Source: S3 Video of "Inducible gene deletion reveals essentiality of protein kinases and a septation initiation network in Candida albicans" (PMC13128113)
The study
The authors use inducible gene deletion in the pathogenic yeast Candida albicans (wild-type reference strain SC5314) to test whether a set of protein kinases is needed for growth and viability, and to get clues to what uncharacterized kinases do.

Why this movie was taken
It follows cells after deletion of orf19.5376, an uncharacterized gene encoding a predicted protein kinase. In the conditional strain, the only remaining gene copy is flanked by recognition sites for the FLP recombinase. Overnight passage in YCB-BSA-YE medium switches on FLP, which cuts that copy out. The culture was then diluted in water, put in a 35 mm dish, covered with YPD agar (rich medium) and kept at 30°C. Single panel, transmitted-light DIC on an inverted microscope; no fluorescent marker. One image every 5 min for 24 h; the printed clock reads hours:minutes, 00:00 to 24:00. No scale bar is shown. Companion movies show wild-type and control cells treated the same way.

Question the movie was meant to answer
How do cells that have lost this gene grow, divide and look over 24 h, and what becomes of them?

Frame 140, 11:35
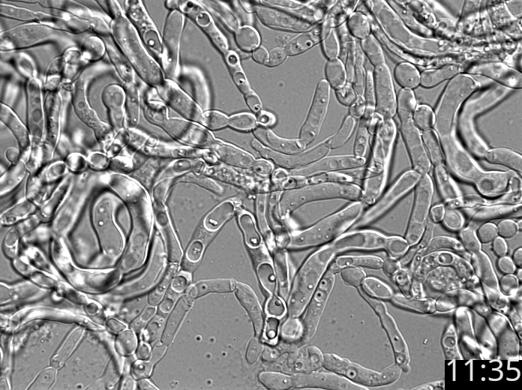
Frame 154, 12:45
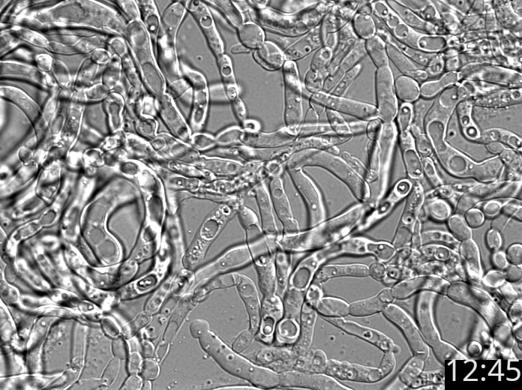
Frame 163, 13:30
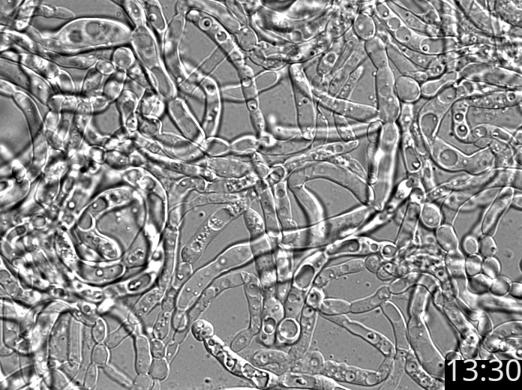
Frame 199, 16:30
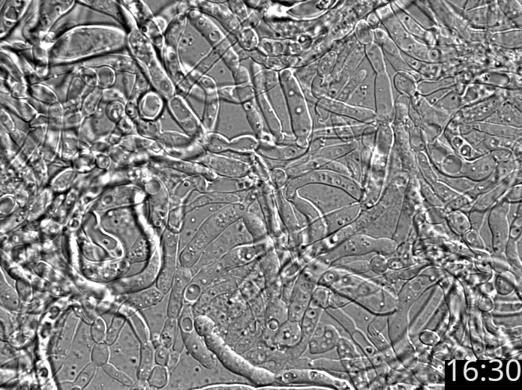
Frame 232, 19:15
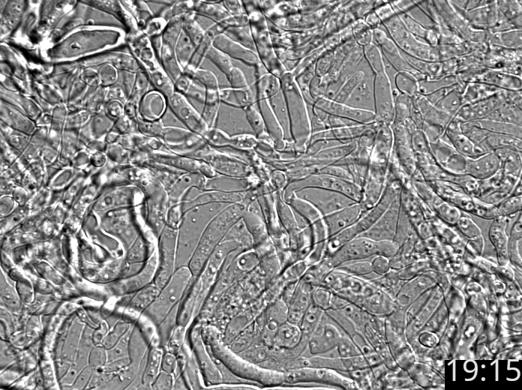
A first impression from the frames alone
The newest bud or tip balloons just before the cell is lost. Seen: in several separate cells a fresh bud or tip widens or becomes lobed, then bud and supporting cell lose their outline within minutes, with granules outside in some cases. Known: newly deposited wall is the most extensible and depends on wall-integrity signalling and focused secretion. Inference: the cells may fail to reinforce or confine growth once a bud starts, so the failure could be tied to a growth step rather than be random decay. Other cells collapse without visible ballooning, so this is not the only route.

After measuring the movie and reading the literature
Kinase-deficient yeast cells often burst soon after budding
In two movies of Candida cells without working Elm1-like kinase, 13 of 17 scored bursts came within about 25 minutes of a new bud appearing, but most of those buds had not ballooned and the cause is untested.

The tests that would settle cause, osmotic rescue and fast imaging of dye entry, cannot be run on these movies. What can be tested is timing, and there the evidence is favourable but not uniform.

Candida albicans cells that lose orf19.5376, an Elm1-like kinase, grow as chains of elongated cells and finally lyse. The first reader proposed that the newest bud balloons just before a cell is lost. The listed events are real. The arched central cell buds at 117, the bud becomes bulbous, and the cell collapses at 124. Two neighbours with buds from 131-134 are lost at 138, and a lower cell buds at 237 and is gone at 242. The left-edge case is poorly resolved. A cell in open space starts a small bud at 80-81 and has emptied by 82, along with the cells joined behind it. Two other main-movie losses showed no new bud.

In the sparse kinase-dead movie, S7, 9 of 10 scored lyses followed a new bud within 25 minutes. Surviving cells bud about every 80 minutes, so chance would give about a third (P = 0.0002). With the least clear events dropped and the shortest interval used, P rises to 0.07. In selected regions of the auxin movie, S8, 4 of 7 fit; two lyses came about 50 minutes after budding and one had an old bud. Together that is 13 of 17. Scoring was unblinded, and events within a chain are not independent.

Ballooning is less general. About 5 of these 17 had clearly wide buds, four of them in S8, and bulbous buds also survive. At 132-136 the lobed shape coincides with contact.

Sampled frames of the S5 control show crowded normal yeast without lysis. The orf19.3456 mutant bursts differently.

Where the breach occurs is unresolved. Granules lie beside the bud in 4 of 10 S7 lyses, but elsewhere debris runs along a chain. The paper shows defective chitin at necks and septins moved to tips, compatible with a weak bud or a weak neck. Failed wall-integrity signalling is a guess.

The paper reports eventual lysis; I found no link to bud timing in the text searched or in Figs 4-6 and S4, S6, S7 and S8. Yeast zygotes without the wall sensor Wsc1 lyse with small buds and are rescued osmotically, and C. albicans can lose integrity at the neck when Phr1 is absent and Chs1 blocked. This is a new case of a known kind.

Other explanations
1. Neck or septum failure, budding only the trigger (about 30%). For: chitin absent or misplaced at constrictions and septins lost from necks; joined compartments empty together (main 82, S7 119). Against: debris beside the bud in 4 of 10 S7 lyses. Not separable at 5 min without a marker.

2. Coincidence of frequent budding plus unblinded scoring (about 20%). For: buds are common, the strict count (7/10) with the short interval gives P = 0.07, and 3 of 7 S8 events do not fit. Against: 9/10 in S7 with the median interval, P = 0.0002.

3. Ballooning as the specific precursor (about 10%). For: clear in main 117-124 and 237-242 and in 4 of 7 S8 events. Against: about 5 of 17 in S7+S8, and bulbous buds survive.

4. Contact or confinement under agar. Likely explains the lobed shape at 132-136 (about 60%); unlikely as cause of death, since S7 cells burst in open space and S5 control cells crowd without visible lysis.

5. Focus or imaging artefact (below 5%): clear cases empty irreversibly and release granules.

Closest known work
Nearest: PMC8703914 (opened). S. cerevisiae wsc1Δ zygotes lyse 'generally as a zygote with a small bud', with osmotic rescue. Same: lysis soon after a bud starts. Different: species, gene, mating zygotes, osmotic test done. Left as new: the same timing after loss of an Elm1-like septin kinase in C. albicans, from counts in these movies.

PMC6882867 (opened): C. albicans phr1Δ cells with Chs1 inhibited lose integrity especially at the neck and become multinucleate. Same: species, septum defect plus lysis. Different: breach at neck, wall enzymes. Supports the neck rival.

PMC13128113 (source, opened): reports eventual lysis and septum defects in the same strains, not its timing.

PMC7299981 (search excerpt only): C. glabrata elm1Δ is elongated with a thicker wall and more chitin.

PMC13557712 (search excerpt only): Elm1 and Gin4 in septin stability and cytokinesis.

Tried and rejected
An automatic search for sudden local change was swamped by growth and focus layers. Ballooning as a general precursor was rejected (about 5 of 17 in S7+S8; bulbous survivors). Breach only at the tip was not accepted: debris runs along chains in main 82, S7 119 and S8 76. A strict short window was not upheld in S8: lyses at 64 and 73 came about 10 frames after the bud and one at about 74 had an old bud. S8 was scored in selected regions, not the whole field, and bud intervals there were not measured. In S2 a cell bursts around its body near 122 with no new bud noted. Main events after about 140 are mostly unscorable because of overlap. Osmotic rescue, dye entry and wall reporters cannot be run here.

